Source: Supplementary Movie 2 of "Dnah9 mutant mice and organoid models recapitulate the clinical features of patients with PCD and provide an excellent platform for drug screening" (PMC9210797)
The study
The authors found DNAH9 mutations in a child with primary ciliary dyskinesia, a disease of motile cilia. DNAH9 is a heavy chain of the outer dynein arms, motor complexes in motile cilia. They made Dnah9 knock-down (KD) mice by CRISPR/Cas9 and studied their airways, and also airway organoids grown from them.

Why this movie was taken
It shows the nasal cilia of the KD mice; a separate movie shows wild type. Nasal mucous membrane from a 40-day-old Dnah9 KD mouse (called KO in the online caption) was placed in a glass-bottomed dish in DMEM/F12 medium and filmed ex vivo through a 100× oil lens. It is a single greyscale panel with no fluorescent marker described. Video was captured at about 200 frames per second and is stated to play at 5 per second, so successive original frames are about 5 ms apart; many frames in this file are repeats. No clock is visible in the first and last frames. The caption gives a 10 µm scale bar, but none is visible in those frames.

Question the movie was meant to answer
How, if at all, do the nasal cilia of Dnah9 KD mice move, and at what rate and in what pattern?

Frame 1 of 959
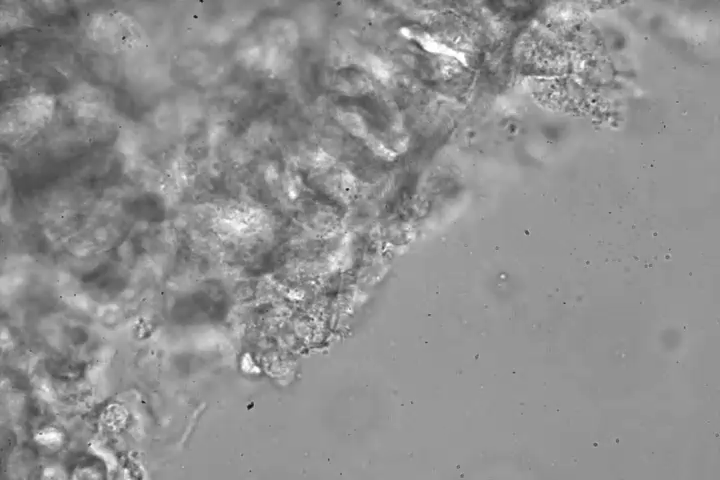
The nasal lining of this 40-day-old Dnah9 knock-down mouse is respiratory mucosa, whose multiciliated cells normally each carry a dense carpet of motile cilia that sweep mucus along the surface. In a healthy cilium, inner and outer dynein arms walk along neighbouring microtubule doublets of the 9+2 axoneme, and linkages between doublets turn that sliding into bending. Outer arms mainly supply power and beat frequency, while inner arms shape the bend. DNAH9 is an outer-arm heavy chain that, in human airway cilia, is concentrated in the distal part of the axoneme, with DNAH5 extending along the whole length. Losing DNAH9 could therefore weaken or distort the beat without necessarily stopping it, and the film tests how much movement remains.

Here the excised tissue meets the medium along an irregular border, where granular cell clusters bulge outward, probably epithelial cells loosened by dissection. I cannot confidently resolve a ciliary fringe along that border, which could reflect focus and the thick, unstained tissue as much as sparse cilia. Small particles lie in the medium beside the tissue, and their later drift or stillness could reveal flow driven by cilia. A single frame cannot show whether any cilium is beating.

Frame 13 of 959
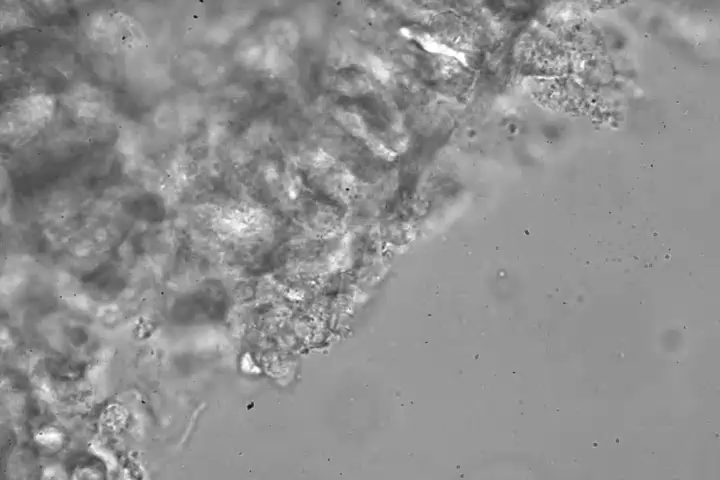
The nasal mucosa has been sampled only once more since the start, because each camera exposure is held for twelve file frames: about 5 ms at the stated capture speed. The tissue border, the bulging cell clusters and most particles in the medium keep their positions. That is not evidence of paralysis, since reactivated mouse tracheal cilia have been measured at 3 to 15 Hz (PMC11312401), or roughly 70 to 330 ms per beat, so even healthy cilia might show only a small part of a stroke in this time.

One patch just inside the border carries fine, parallel streaks that are probably a ciliary tuft lying over the tissue. The streaks change more than the cell bodies deeper in the tissue do, which could be the first sign of bending. Texture everywhere also softens slightly with image compression, so one step cannot decide it. If dynein-driven sliding persists there without DNAH9, probably through inner arms and any remaining outer arms, the streaks should shift back and forth repeatedly.

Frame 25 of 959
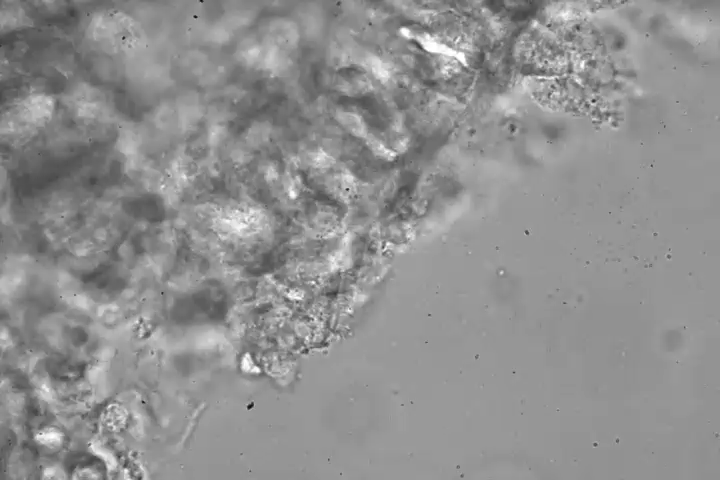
The streaked tuft just inside the free edge is moving, while the tissue behind it holds still. Two exposures after the start, about 10 ms, its hair-like streaks have shifted so that bright and dark parts have largely traded places, and the clump of cells lying between the tuft and the medium is displaced with it. Deeper tissue and the fixed specks keep their places, so the whole explant has not moved. A compression refresh alters texture across the tissue and would not reverse this one patch and its neighbouring clump together.

A tuft bending and tugging on the loosened cells beside it is the likeliest cause. It would mean that some dynein-driven sliding survives the loss of DNAH9, probably powered by inner arms and any outer arms still assembled in the proximal axoneme. Half of a possible swing is all that has been sampled, so there is no beat rate yet, and the time is too short to judge flow.

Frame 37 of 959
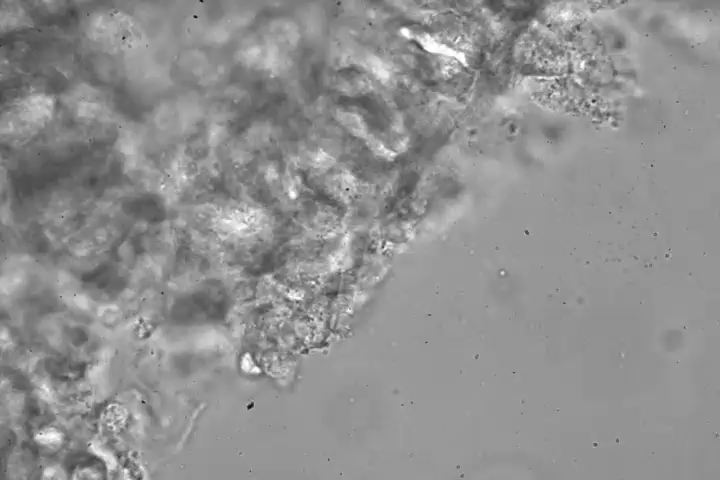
The tuft just inside the free edge of the knock-down mucosa is still in motion: its streaks have changed shape again within one new exposure, about 5 ms, while deeper cell bodies keep their outlines. It has not yet returned to its first position, so one complete stroke cannot be claimed. The dark band along the middle of the edge, by contrast, stays as it was, and its earlier broken look is probably only a change in image sharpness.

The movement stays inside the tuft's own outline and does not fan out into a wide sweep. Small-amplitude bending by inner arms and remaining outer arms would look like this. Most of the rest of the border shows no stroke at all, which could mean immotile cilia, cilia out of focus, or surface without cilia. The particles in the medium have had almost no time to reveal flow.

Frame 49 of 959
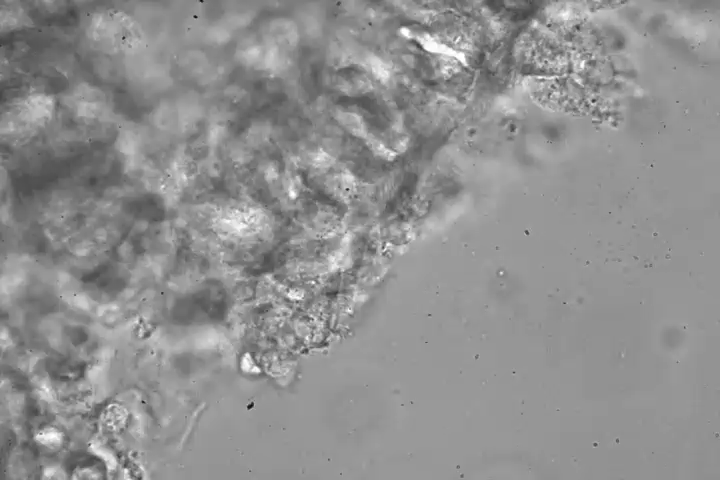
The tuft beats: at this fourth exposure after the start its streaks are back near their first arrangement, having passed through the opposite one halfway, and the neighbouring clump of cells has returned with it. The streaks keep a spacing and orientation that would suit a row of cilia seen over the epithelial surface, and the clump is probably being rocked passively by them.

Rhythmic return shows that the axonemes are built and still generate bending without normal DNAH9 levels, which fits a motor defect better than a failure of ciliogenesis or complete paralysis. Inner arms and remaining outer arms are the probable motors, though the movie cannot tell them apart. At the stated capture speed the cycle lasts about 20 ms, faster than the 3 to 15 Hz reported for reactivated mouse tracheal cilia (PMC11312401), so I would count it in exposures and not trust it in hertz. Only one cycle has been seen, and it is confined to this part of the border.

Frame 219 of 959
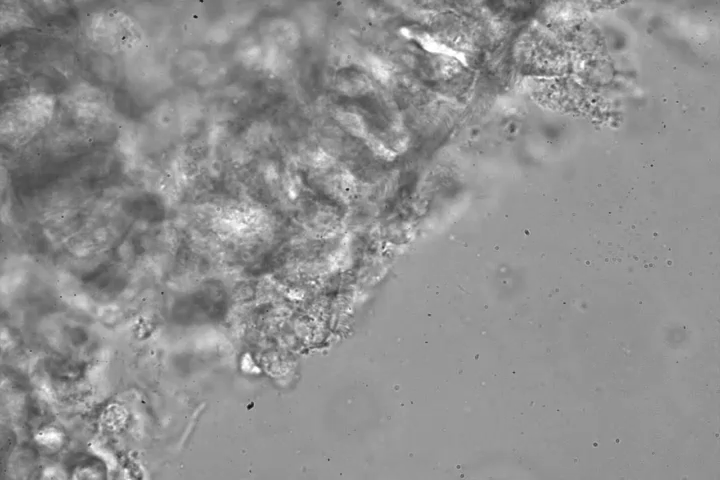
The knock-down tuft just inside the free edge keeps beating, swinging back and forth about three times while its cilia stay rooted in the same place. About 70 ms have passed, and its streaks return to a similar arrangement every four exposures or so. The clump of cells between the tuft and the medium rocks at the same rate, as a loosened neighbour would if the cilia push on it. The excursion is small and stays within the tuft, with no wide forward-and-return sweep, as expected if outer-arm power is reduced and inner arms carry more of the bending.

A second, smaller spot behind the upper part of the dark edge band wavers more slowly, about once in seven exposures; it could be another tuft out of focus. The streaks along the dark band itself grow sharper and softer without a rhythm, so I cannot call them motile. One particle in the medium blurs and shifts only slightly, so no strong flow is evident. Many sharp specks, including some over the tissue, are fixed and lie on the glass or optics, so their stillness says nothing about flow.

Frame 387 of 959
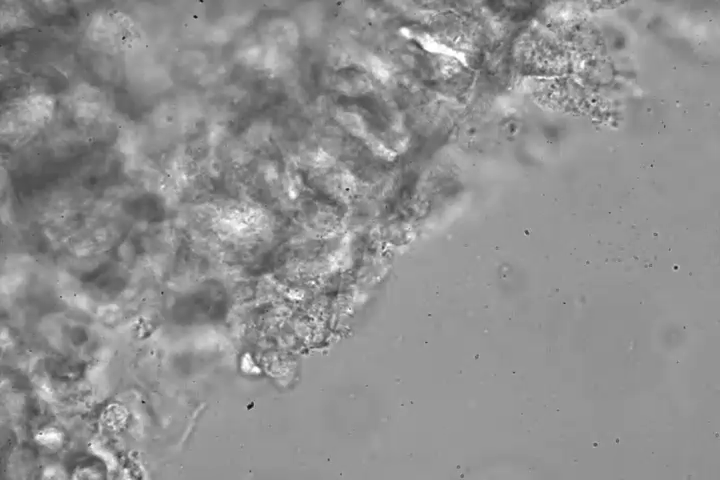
The knock-down tuft continues the same small beat through another three or so cycles in about 70 ms, again returning every four exposures or so, and the clump beside it rocks in step. The second spot behind the dark edge band also keeps its slower rhythm, so the two do not share one beat. That would fit separate groups of cilia whose remaining dyneins work at different rates, though the slower spot is too blurred to identify.

Most of the border stays still, including the streaks along the dark band, which only soften and sharpen along with deeper tissue. Those could be immotile cilia, cilia pressed flat, or surface folds. Motion is therefore patchy: a small active area with a weak stroke beside a long quiet edge. A few particles in the medium shift slightly or change focus, one coming into sharper focus well away from the tissue. Diffusion, settling or feeble flow could do this; no strong, directed ciliary current is evident.

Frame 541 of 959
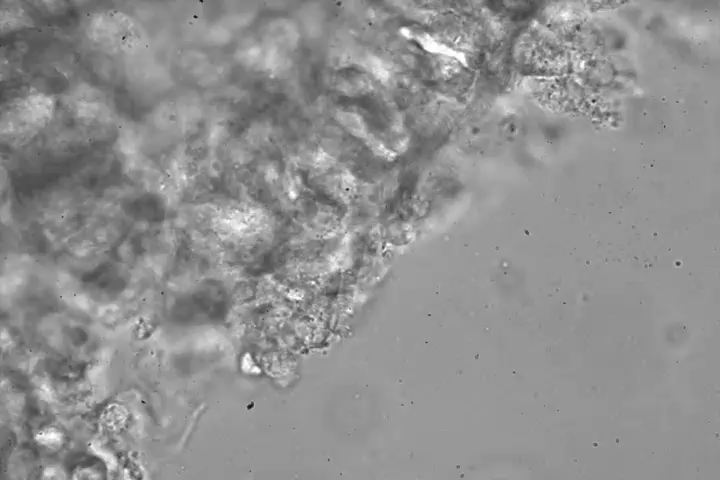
The knock-down tuft is still beating at an unchanged pace, about one cycle every four exposures, and has now done so since the start, about 225 ms at the stated capture speed. Its streaks appear, slant and return in a regular order, and the clump of cells beside it rocks with them, while the cell bodies behind do not. That separates the beat from compression, which softens and sharpens the whole tissue irregularly.

The stroke remains small: the cilia never leave the tuft's outline or fan out over the medium. Persistent rhythm with little amplitude suggests that the switching between dyneins that times each bend is intact, while the force or the bend shape is poor, as loss of distal outer arms might cause. This is my guess, since the motors themselves are not labelled. The row of streaks along the dark band shows no rhythm of its own. A few out-of-focus particles in the medium have shifted slightly, while fixed specks stay put; diffusion or feeble flow would suffice, so strong ciliary transport is not evident.

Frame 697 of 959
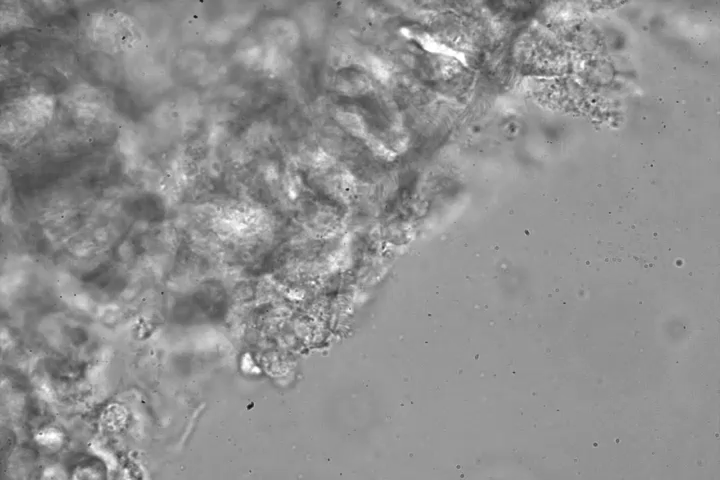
The knock-down tuft keeps bending in small, regular movements. Its hair-like streaks alternate between curved and straighter, oblique shapes and come back every four exposures or so, about three cycles in this interval of roughly 65 ms, while the cell bodies just behind hold their outlines throughout. Neighbouring parts of the tuft reach the same position at slightly different times, so the cilia are probably not all in phase, perhaps with a short local wave among them.

I still see no wide forward-and-return sweep. Inner arms plus residual outer arms could sustain such low-amplitude bending if distal outer-arm power is lost. The streaks along the dark edge band change mainly in distinctness, without a repeating cycle, so the beat should be assigned to the tuft and not to that whole row. Over this interval unfocused particles in the medium drift only slightly, so effective transport is not evident.

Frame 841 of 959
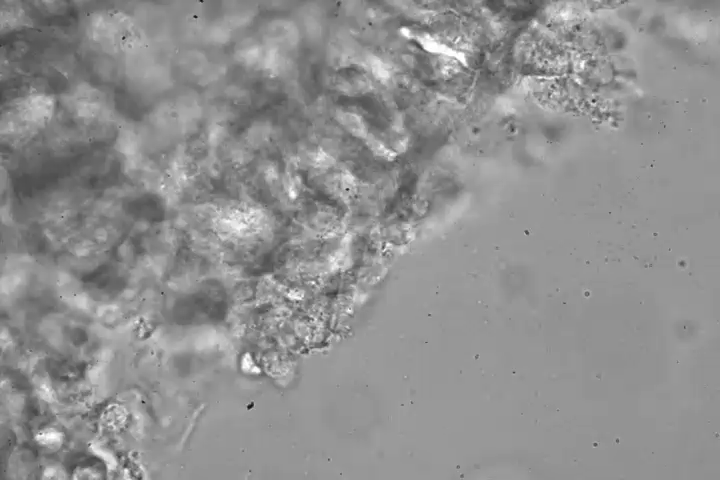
The knock-down tuft is in the same state as before: about three more small beats in roughly 60 ms, at the same pace, with the adjoining clump of cells still rocking beside it. The latest exposure looks smooth, but so does nearby tissue, so compression hides the streaks there and this is not a pause. No group of cilia makes a wide forward-and-return sweep, and the long stretch of border on either side of the active patch stays quiet. Persistent weak bending, probably driven by inner arms and any remaining outer arms, still fits best.

Unfocused particles in the medium move by small, unequal amounts; the largest displacement, of one blurred particle, is away from the tissue, while others hardly move and specks fixed to the optics stay put. Diffusion, settling or convection after mounting could account for this, so it is weak evidence for ciliary flow.

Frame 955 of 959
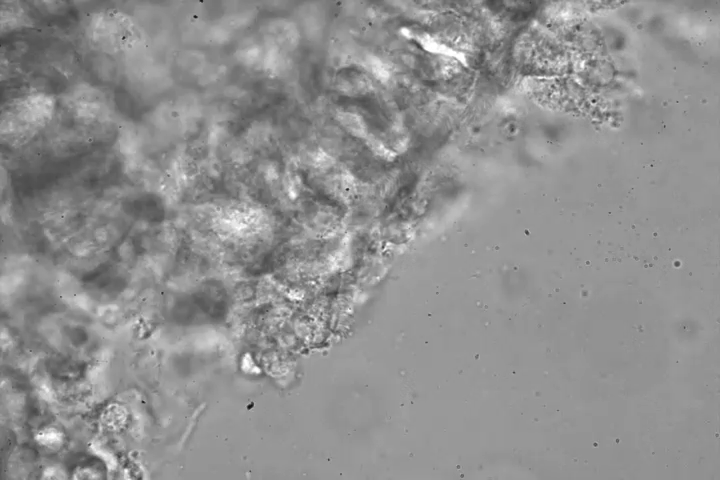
The knock-down tuft ends the recording as it began, beating in place with small, repeated bends about every four exposures, while the clump of cells beside it rocks in step and the cell bodies behind hold still. About two more cycles pass in the last 45 ms, and the whole recording covers about 0.4 s at the stated capture speed. No group of cilia makes a wide forward-and-return sweep at any time, and most of the border shows no rhythm. Some cilia are therefore motile with a weak stroke, probably powered by inner arms and remaining outer arms, while others may be immotile, out of focus or absent.

Particles in the medium have shifted only slightly and not all in one direction, so there is no sustained transport. Such weak, local beating would be expected to clear mucus poorly, but this movie does not measure clearance, and comparison with the wild-type film is needed to attribute the weakness to DNAH9 loss.

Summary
In healthy nasal mucosa, multiciliated cells clear mucus because dynein arms slide axonemal doublets and linkages turn the sliding into bends. DNAH9 supplies part of the outer-arm power; in people its loss affects the distal cilium and subtly impairs bending (PMC13743698). Each exposure is held for twelve file frames, so the film holds about 80 exposures, roughly 0.4 s at the stated capture speed.

One tuft just inside the free edge beats from the first exposures to the last. Its streaks reverse by frame 25, return by frame 49, and repeat about every four exposures to frame 955, while a clump of cells beside it rocks at the same rate. A second, blurred spot behind the dark edge band wavers about once in seven exposures. The rest of the border shows no clear rhythm, including the streaks along the dark band, which mainly sharpen and soften with image compression. No cilia make a wide sweep, and particles in the medium shift slightly without sustained directed flow.

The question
Largely answered for pattern, only partly for rate. The knock-down cilia are not all paralysed: a small patch beats regularly with a small stroke, and the rest of the edge looks still. The kymograph line misses this patch and crosses a slowly wandering particle, so its straight traces do not argue against beating. In the wild-type film almost the whole edge carries a clear ciliary fringe in vigorous motion, with exposure-to-exposure displacements several times larger, and particles stream along it; here the average flow is close to zero. The tuft's cycle of about 4.2 exposures would be about 47 Hz at 200 frames per second, well above the 3 to 15 Hz measured in reactivated mouse tracheal cilia (PMC11312401). Wild-type tufts also differ, some repeating about every three exposures and others about every seven. The stated timing, or sampling too sparse for fast strokes, may be at fault, so I would not quote hertz or claim slowing from this tuft. One film per genotype, with different tissue edges and focus, cannot by itself assign the difference to DNAH9.

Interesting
First, rhythm survives while reach is lost. A steady beat with a small stroke suggests that the timing of dynein switching persists when outer-arm power falls. Confidence that the tuft beats is high, but low for the mechanism; tracking single cilia side-on, with electron microscopy of proximal and distal outer arms, would test it.

Second, motion is patchy, and the two moving spots keep different paces. The knock-down may be uneven between cells, or dissection may have damaged most of the edge. Confidence is moderate for the patchiness and low for the cause; DNAH9 and acetylated-tubulin staining of the filmed tissue would separate them.

Third, a slender rod beside the tissue keeps the same slight curve throughout, even though cilia beat elsewhere on the explant. It could be a shed ciliary bundle, a bacterium or a fibre, and it shows no movement of its own. Confidence in its identity is very low; tubulin and DNA staining, with a scale, would distinguish these.

